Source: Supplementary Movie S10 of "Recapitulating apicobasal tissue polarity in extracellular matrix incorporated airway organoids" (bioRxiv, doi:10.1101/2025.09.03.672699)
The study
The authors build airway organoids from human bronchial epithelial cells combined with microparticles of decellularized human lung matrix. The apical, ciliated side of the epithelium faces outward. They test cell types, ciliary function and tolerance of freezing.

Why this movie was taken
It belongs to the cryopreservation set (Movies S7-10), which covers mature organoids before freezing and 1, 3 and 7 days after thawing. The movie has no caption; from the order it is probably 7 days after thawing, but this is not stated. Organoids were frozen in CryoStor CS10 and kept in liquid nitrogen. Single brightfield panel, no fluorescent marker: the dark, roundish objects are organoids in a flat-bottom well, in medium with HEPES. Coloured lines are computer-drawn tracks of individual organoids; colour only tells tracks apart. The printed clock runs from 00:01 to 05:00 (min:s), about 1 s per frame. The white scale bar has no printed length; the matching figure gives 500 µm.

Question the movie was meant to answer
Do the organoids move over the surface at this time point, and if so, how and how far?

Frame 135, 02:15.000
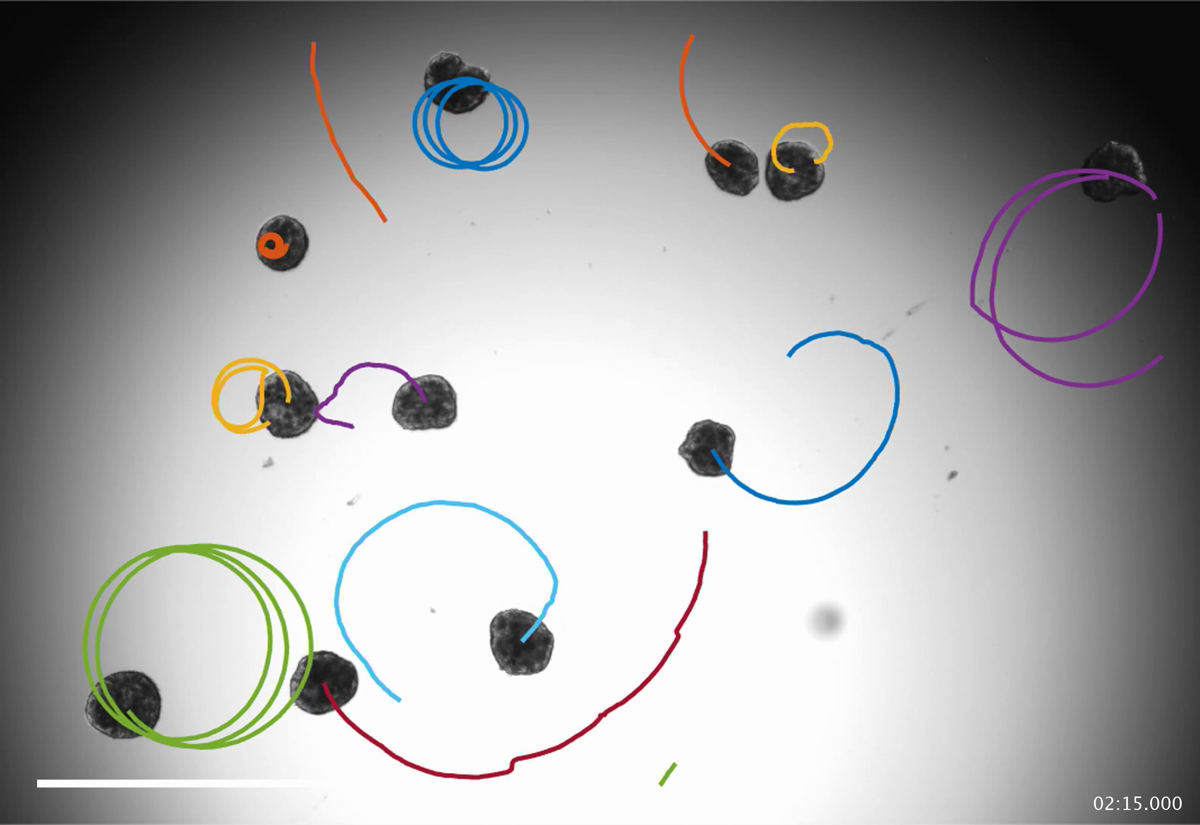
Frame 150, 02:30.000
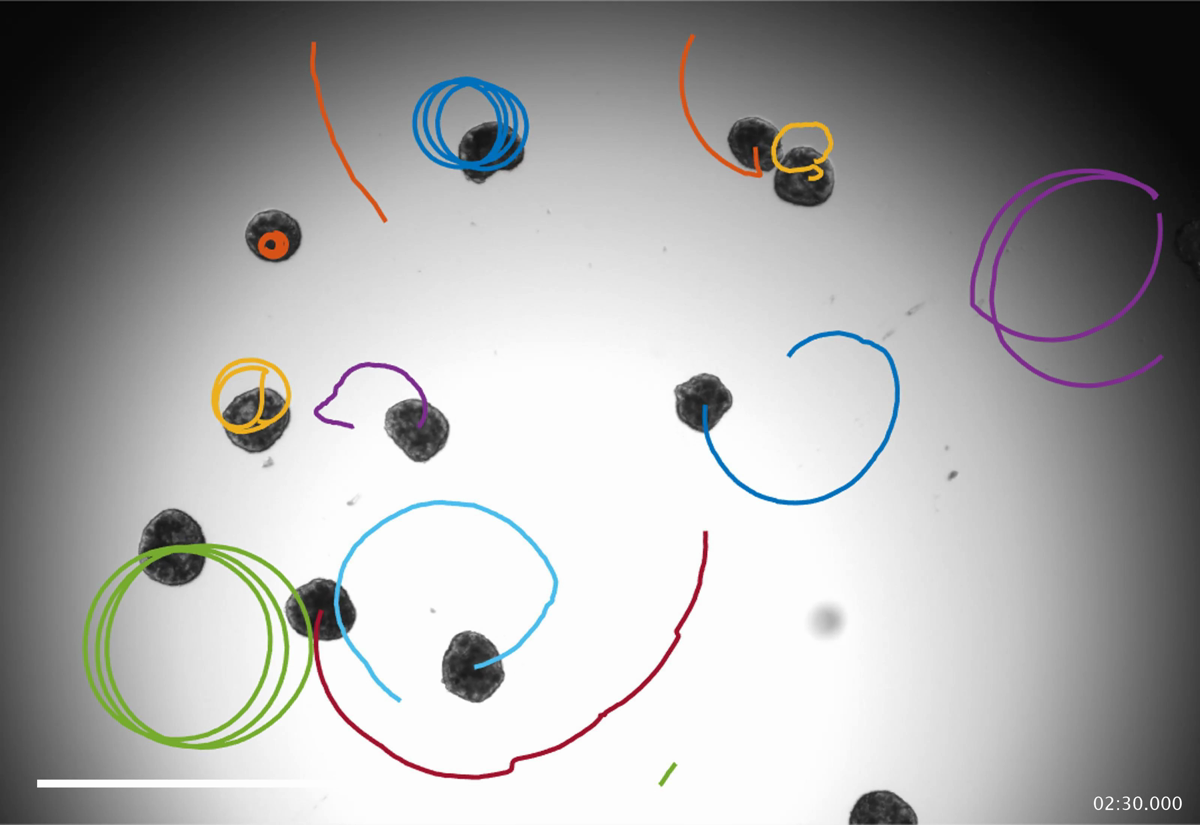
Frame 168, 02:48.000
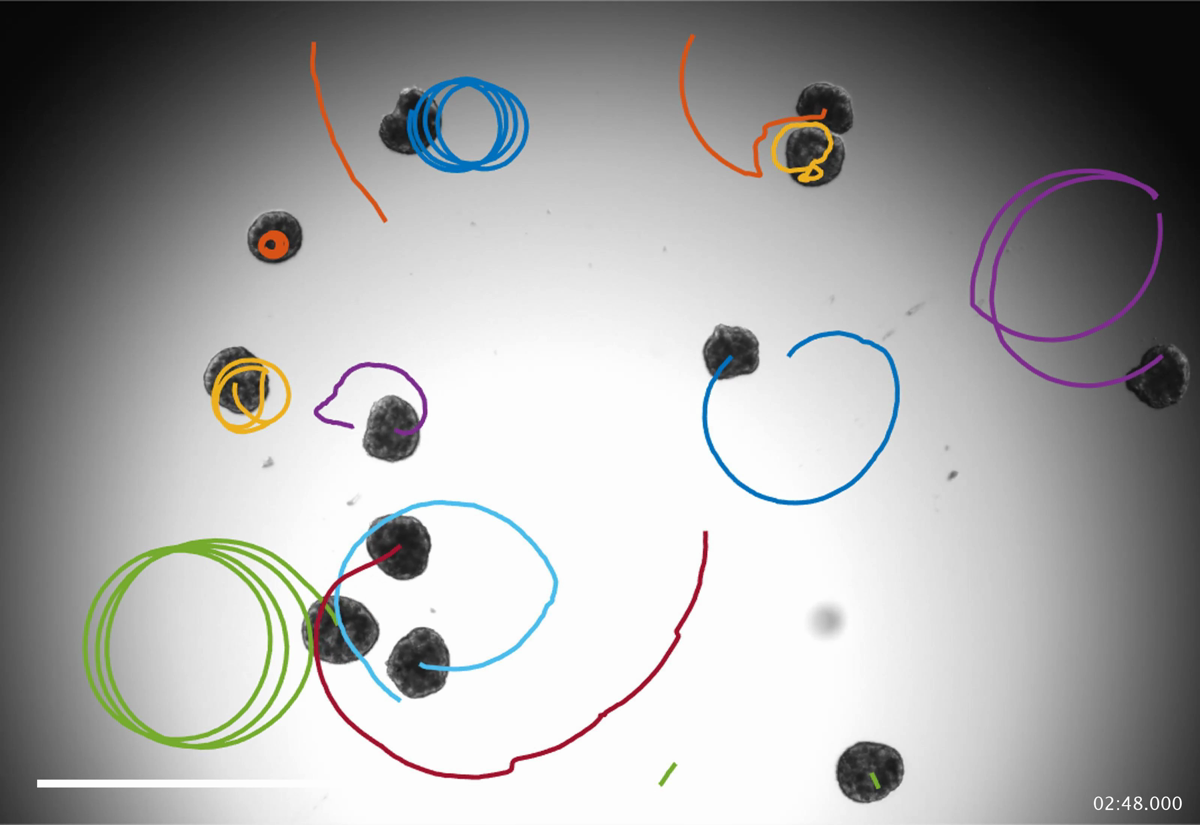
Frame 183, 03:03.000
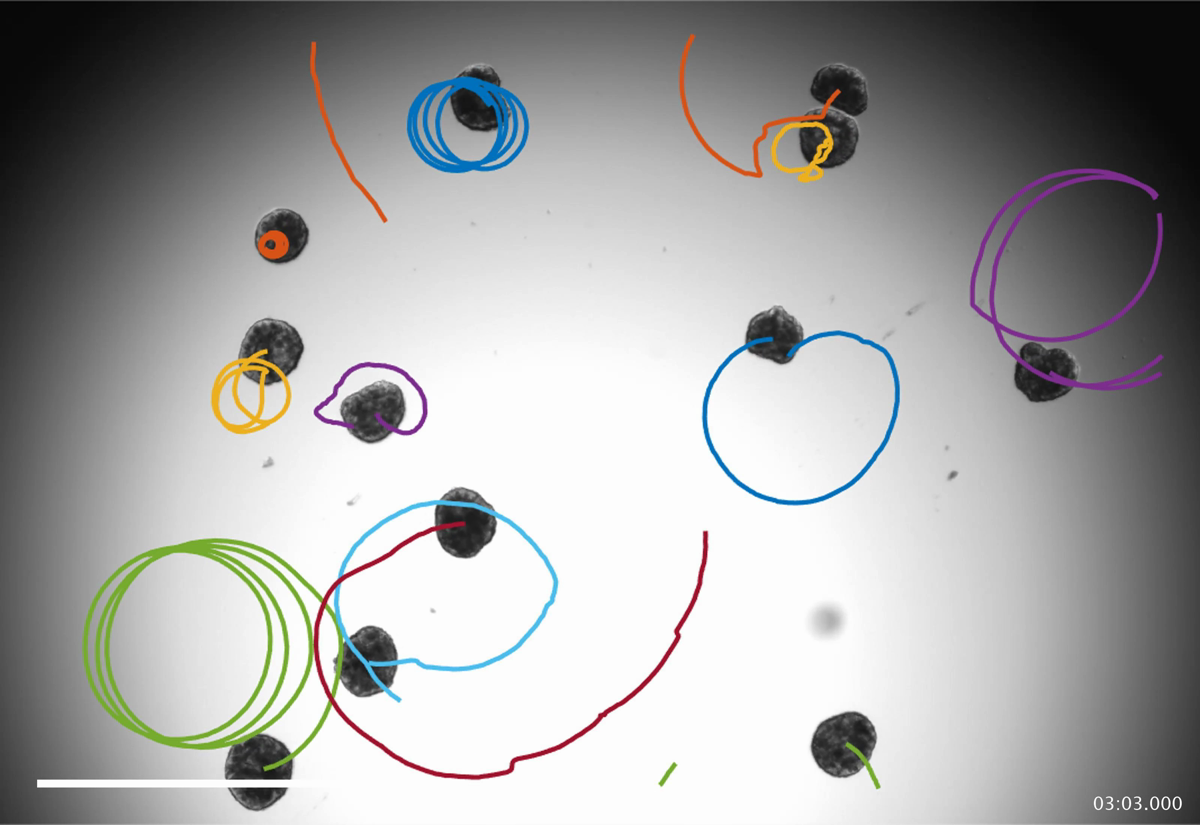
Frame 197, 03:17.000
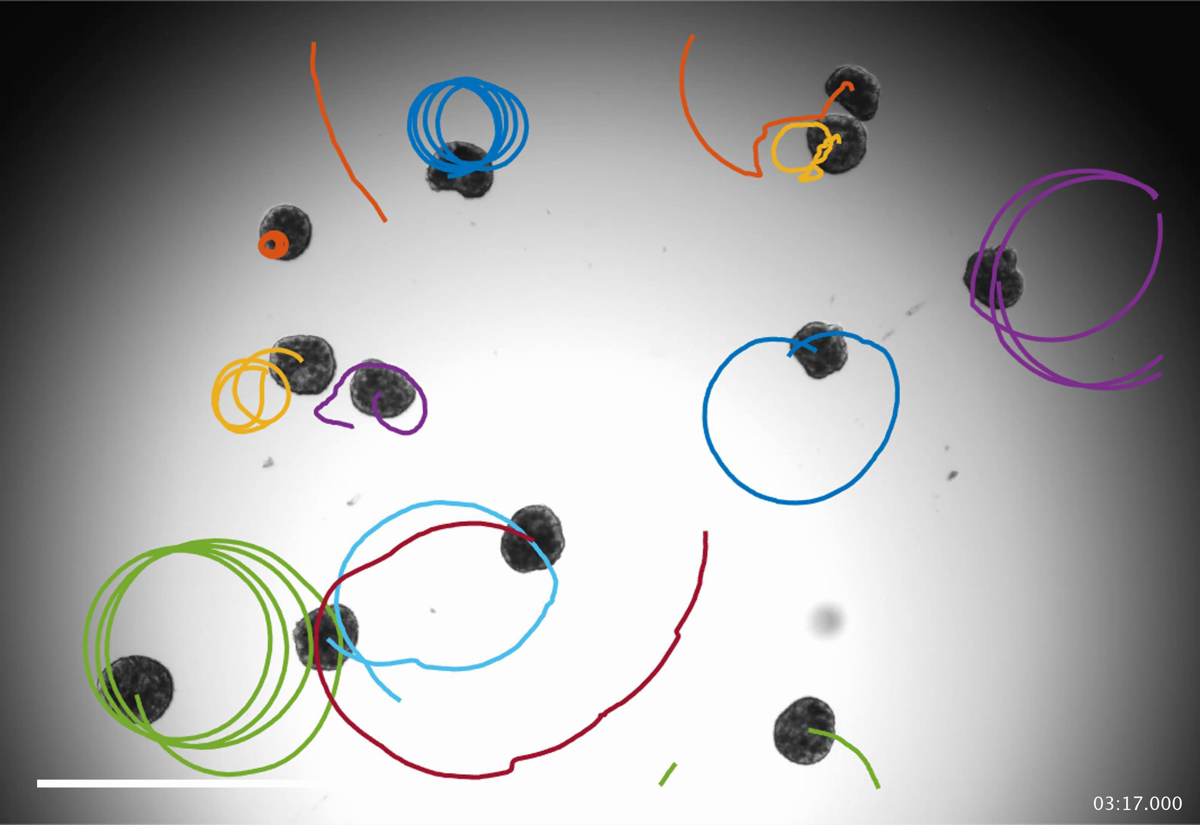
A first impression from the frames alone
Two organoids meet, slide around each other, then swim as a lasting pair. Seen: the two touch, slide and pivot without locking, stall, then travel together on a shared anticlockwise arc out of the field. A touching pair comes back at the upper edge near frame 291, where continuing that arc would bring it, so it is probably the same pair. The pair moves at about 6-7 µm/s. The weak partner alone moves several times slower, and the strong one alone is roughly 10 µm/s by rough estimate. A pair speed near the average of the two is what summed thrust against summed drag would give. Both members turned anticlockwise alone, and the pair does too. Apical-out surfaces are not expected to bond, so mucus, interlocked cilia or opposed flows are all guesses. This could be an early step of fusion, or active swimmers bound by their own flow.

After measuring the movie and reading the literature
Swimming airway organoids collide; a few travel paired
Of 11 collisions between cilia-driven human airway organoids that could be followed, 3 ended with the two travelling together until they left view, and in 2 of those 3 the bodies turned as one, while 6 pairs simply parted.

The organoids in this movie are small balls of human airway tissue with beating cilia outside, and most draw their own circles on the dish. The first reader saw two meet and leave as a couple. That is real. Segmented from the pixels, the fast incomer reaches the slow resident at frame 135 and they touch until the image edge cuts them off about 100 s later. The incomer slides about 100 degrees around the resident, both stall for about half a minute, and near frame 200 they set off together.

What holds them is untested: no contact was stained or treated. What can be measured is whether they turn as one body. In travel their distance varies by under 1 px, and the axis, path and both surface patterns turn 56, 51, 48 and 66 degrees. This is suggestive only, because the resident alone spun at about the same rate. More telling, both nearly stopped spinning during the stall. A touching pair in the same movie that later parted turned by very different amounts, so the measurement can tell sliding from locking.

Six movies gave 13 touching pairs, 11 of them long enough to judge: 4 stayed in contact to the edge or the end, 1 touched on and off, and 6 parted. Three of the 4 travelled together. In S1 a swimmer carries and turns an almost motionless organoid at 7.4 um/s, the clearest case. The S7 pair travels together, but its bodies do not turn with its axis, and the S8 pair pivots in place without being rigid. One-body turning therefore rests on 2 of 11 collisions. The cilia-inhibited movie S4 had no encounters and is no control.

Two claims of the first reader do not hold up. Pair speed as the average of the members fits S10 only and fails in the other three lasting contacts. The pair returning at frame 286 may be the same one, but extrapolation misses by about 70 px and the texture test gave no result.

A weak physical bond is my best guess, at about 50%; binding by flow near the wall is close behind and has theory. The paper draws these tracks in Fig. 6I, and the parts I read say nothing of pairs; one PDF was not opened. Anthrobots are known to self-aggregate, so the kind is known. The AggreBots paper reports that mature ciliated spheroids repelled each other: most contacts here agree, a few do not. If a partner can be carried, velocity per organoid is not always its own, an inference resting on one clear case, S1.

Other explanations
1. Flow-bound pair with no bond, about 35%. For: squirmer theory treats when hydrodynamics near a wall can hold swimmers together after collision (PMC10300678); most pairs part; S7 and S8 are not shown to be rigid. Against: the almost immobile S1 partner is turned with the pair, and S10 bodies stop spinning in the stall. Near-contact flow or friction could still do both.

2. Mechanical jam, a strong swimmer pushing a weak one, about 10%. For: S1 and S10 each join one strong and one weak swimmer. Against: the members travel largely side by side, not one straight behind the other.

3. Early fusion within this window, under 4%. No neck or merged outline is seen in about 100 s. Slower fusion is untested.

4. Artefact (drift, tracking error, overlap in depth), about 1-2%. Other organoids move independently, segmentation was from pixels, and centre distance matches the sum of radii.

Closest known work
Nearest: PMC12467051 (AggreBots, opened). Human airway ciliated spheroids; X. Ren is named in both papers. Merging a pair of fully differentiated CiliaBots failed because beating cilia repelled them and prevented stable contact; only immature spheroids were merged. I did not see their fig. S1 or movie S1. Same: mature outward-ciliated airway spheroids brought together. Different: here 4 of 11 contacts between mature matrix-containing organoids lasted to the edge or end of view. 6 of 11 parted, which agrees with their report.

PMC10811512 (Anthrobots, opened): Anthrobots confined in a small dish self-aggregate and fuse into 'superbots'. Same: spontaneous joining of ciliated airway bodies. Different: no pair kinematics in the passages I read.

PMC12376695 (Anthrobot life cycle, opened): merging counted during growth in Matrigel, not between free swimmers.

PMC10300678 (squirmers near walls, opened): theory behind the main rival.

Left as new: the slide, stall and joint travel sequence, one-body turning in two pairs, and an almost immobile organoid being carried.

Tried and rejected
Average-speed law: fits 1 of 4 lasting contacts, rejected as a rule. Rigid turning in S7 and S8: not supported by the texture measurement. Same-pair return: extrapolation about 70 px off; texture script returned no output. EHNA movie S4 as control: no contacts, uninformative. Scale of 1.82 um/px: corrected to 1.50. Absolute speeds: mine look lower than Fig. 6J (about 13 um/s mean at day 7, read by eye) and I could not resolve why; ratios and angles within a movie do not depend on it. S7 track 14 (frames 82-90) taken as a linking artefact in a three-body cluster and left out of the census. Texture rotation was measured in 3 deg steps every 4 frames, so summed angles carry an error I did not quantify.

